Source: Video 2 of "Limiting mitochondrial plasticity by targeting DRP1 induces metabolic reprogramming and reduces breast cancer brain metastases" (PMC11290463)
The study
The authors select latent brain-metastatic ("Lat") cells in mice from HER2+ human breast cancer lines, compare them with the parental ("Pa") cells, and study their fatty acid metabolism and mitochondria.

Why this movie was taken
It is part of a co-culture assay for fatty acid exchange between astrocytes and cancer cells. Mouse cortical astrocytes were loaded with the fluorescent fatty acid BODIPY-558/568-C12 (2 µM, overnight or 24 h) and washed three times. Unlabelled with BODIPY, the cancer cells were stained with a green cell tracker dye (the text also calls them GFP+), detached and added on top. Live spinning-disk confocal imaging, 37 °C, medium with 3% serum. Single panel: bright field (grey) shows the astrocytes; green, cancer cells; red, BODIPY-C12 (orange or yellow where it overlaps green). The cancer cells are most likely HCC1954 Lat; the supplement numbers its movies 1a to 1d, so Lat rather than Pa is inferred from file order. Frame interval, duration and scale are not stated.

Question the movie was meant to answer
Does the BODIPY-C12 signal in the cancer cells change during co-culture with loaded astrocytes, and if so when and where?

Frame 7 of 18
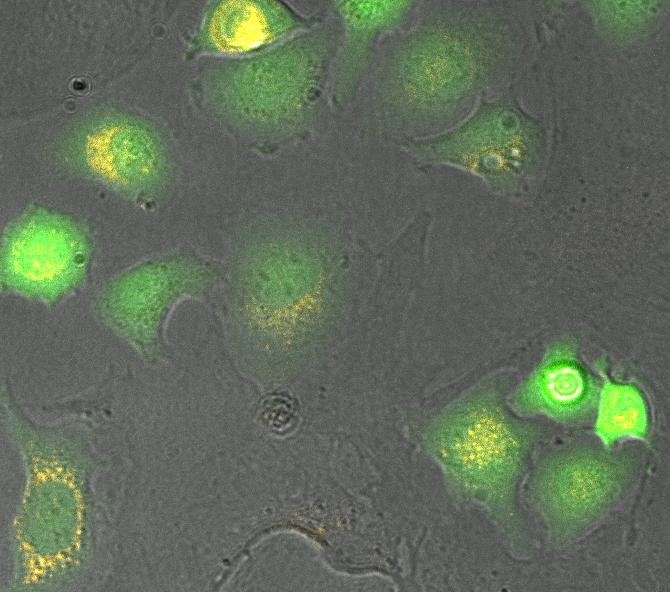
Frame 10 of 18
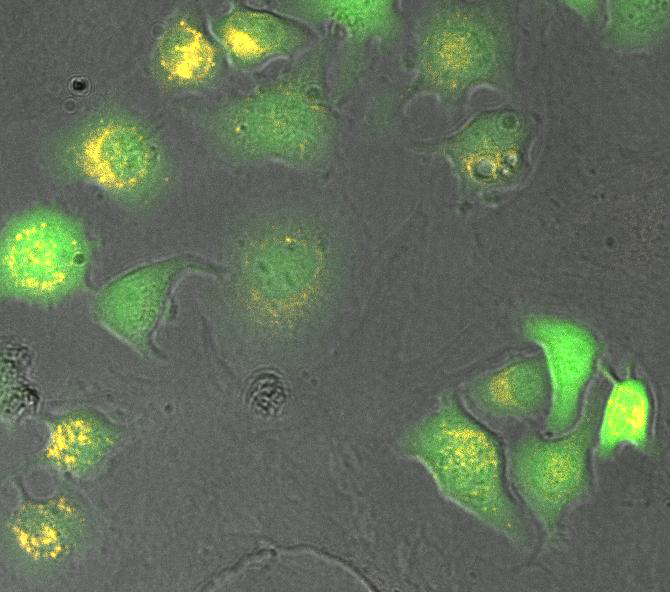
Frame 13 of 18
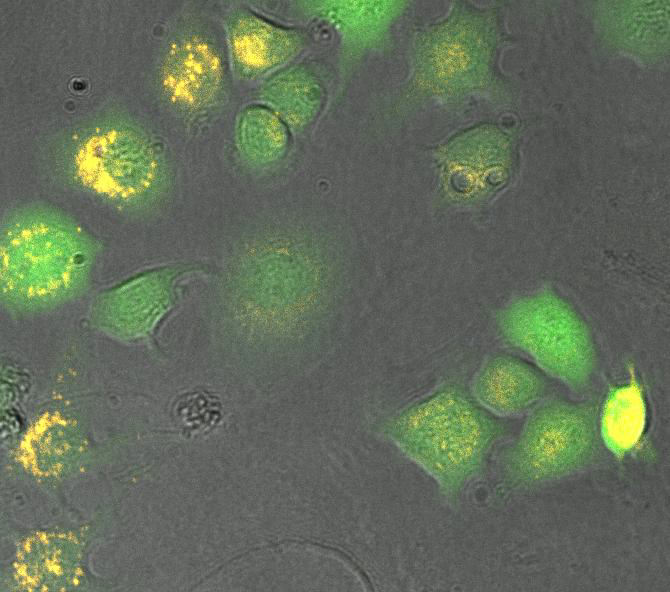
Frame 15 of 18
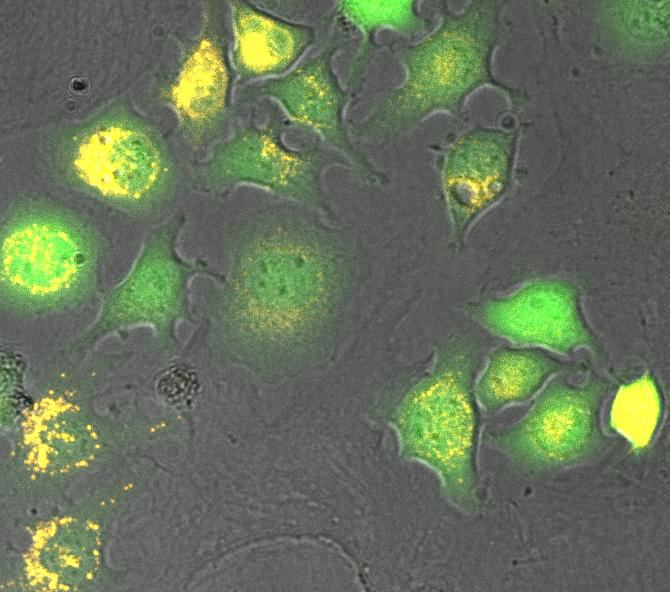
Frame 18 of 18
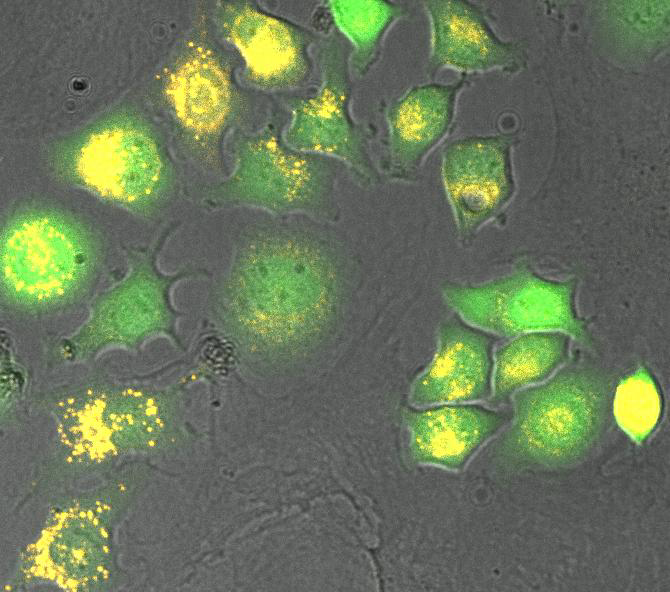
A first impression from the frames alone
BODIPY-C12 dots lie at or beyond the visible tracker-labelled cell bodies, some in rows. Frames show: after the sisters separate, coarse dots appear away from their cell bodies, including a loose line in the space between them and isolated dots on apparently cell-free astrocyte lawn. Their positions change from frame to frame. Inference: the dots may sit in very thin cancer-cell processes or a leftover bridge between the sisters. They could also be left behind on retraction fibres as migrasome-like bodies, be secreted, or have passed back into astrocytes. The last options would make lipid traffic two-way, which a one-way donor-to-acceptor assay would not reveal. Tracker is dim in these sisters, so thin processes could simply be invisible.

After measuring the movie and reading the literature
Stray lipid dots mostly lie in thin processes
Fluorescent fat dots that seem to have escaped from two daughter cancer cells lie mostly on faint, thin extensions of those same cells, and the movie gives no clear case of cancer cells dropping lipid or handing it back to astrocytes.

No membrane marker or depth series exists, and frames are roughly 1.3 h apart (inferred from the 22.5 h label), so enclosure and fate of single dots cannot be tested. What can be asked is whether the dots lie where cancer-cell tracker is present.

After the lower-left cell divides (frames 8-9), its daughters spread and fill with coarse BODIPY-C12 dots. From frame 12 some lie well away from the bright bodies, and in frames 14-17 several form a row. The first reader was right that they are there.

With yellow dots masked, faint tracker strips run out from each daughter, and the row lies on one. Around 37 off-body detections the tracker ring has a median of 9.3 against about 2.1 on lawn. Since that lawn was chosen for low green, I repeated the test at matched distances from the bodies without such choice: 35 of 37 exceed the matched median and 31 of 37 the 75th percentile, but only 11 of 37 the 95th. Dots as a group favour tracker-rich places; single dots are mostly not proved. They come from one sister pair and repeat across frames.

Timing helps. At 23 of 24 positions the ring was at background before the daughters spread, and the lower strip is green before most of its dots appear. Five of five earlier astrocyte puncta have no tracker ring. Bright off-cell beads in Video 1 show at most about +3, which bounds colour bleed and shows that the test can recognise a free particle.

Against this reading, 3 of 40 detections in the whole field fall within bleed range: one on a bright-field process, one near a debris-like body, one on a strand continuous with a cell. Two dots at the upper-left cell's margin have no clear green around them. Release on retraction fibres stays possible for these few.

The parental-cell movie also has off-body dots with tracker around them, 94 of 103 above bleed range, so this is not shown to be special to latent cells. Late saturation of the bodies makes thin cytoplasm look empty.

The passages read count droplets and do not discuss their place in processes. Extended Data Fig. 1e prints this field, and Extended Data Fig. 2e appears to show droplets in elongated processes of fixed cells. Droplets in thin processes of cancer cells are known. Two-way traffic has no positive support here. The likely account is ordinary: droplets in thin, dimly labelled cytoplasm.

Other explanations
1. Leftover bridge between the sisters (about 2%). For: the row lies near the gap. Against: separate strips from each sister, with no continuous link seen.
2. Bodies left on retraction fibres (about 5%). For: the most distal dot stays within 6 px of (127,486) in frames 15-18; one weak-ring dot sits near a debris-like body; two margin dots lack clear green. Against: tracker stays around the distal dot (7.7-14.2), and its strip is about 20-30 px broad.
3. Secretion, return to astrocytes, or debris from dying cells (about 4%). For: BODIPY-positive debris occurs in Videos 3 and 4, and beads in Video 1 frame 18. Against: those lie by dying cells or are round and refractile without a tracker ring; no dot was seen to enter an astrocyte, though this file could not show it well.
4. Pre-existing astrocyte puncta (about 1%). Against: 5 of 5 have no ring and are dimmer and orange-grey.
Display saturation explains why the processes look empty and goes with the leading explanation.

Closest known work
PMC11762852 (opened), the nearest: BODIPY-stained droplets moving through nanotubes or bridges between prostate cancer cells. Same: droplets in thin cancer-cell processes. Differs: bridges and transfer are shown there; here broad, apparently free-ended processes and no transfer. Nothing of substance is left as new beyond the cell line and setting.
PMC4476149 (opened): droplets in nanotubes of endothelial cells, including nanotubes seen during mitosis that resemble retraction fibres with granules. Differs: cell type, bridges.
PMC4446796 (abstract only): droplets disperse to the cell periphery on microtubules in starvation.
PMC9285924 (abstract only): neuron-glia fatty acid transfer assay; calls that lipid transport bidirectional, which this movie does not show.
PMC11187097 (abstract only): migrasomes on retraction fibres.

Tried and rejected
My first lawn null (37 of 37) was selected on low green, so I replaced it with a distance-matched null: the effect holds for the group but only 11 of 37 pass the 95th percentile. Colour bleed as the whole cause: rejected for most dots (up to about +3; 37 of 40 exceed 3.2). Pre-existing astrocyte puncta: rejected. Sister bridge: not seen. The naive p value printed in a check is not used, because detections repeat across frames. Single-dot tracking: not attempted.

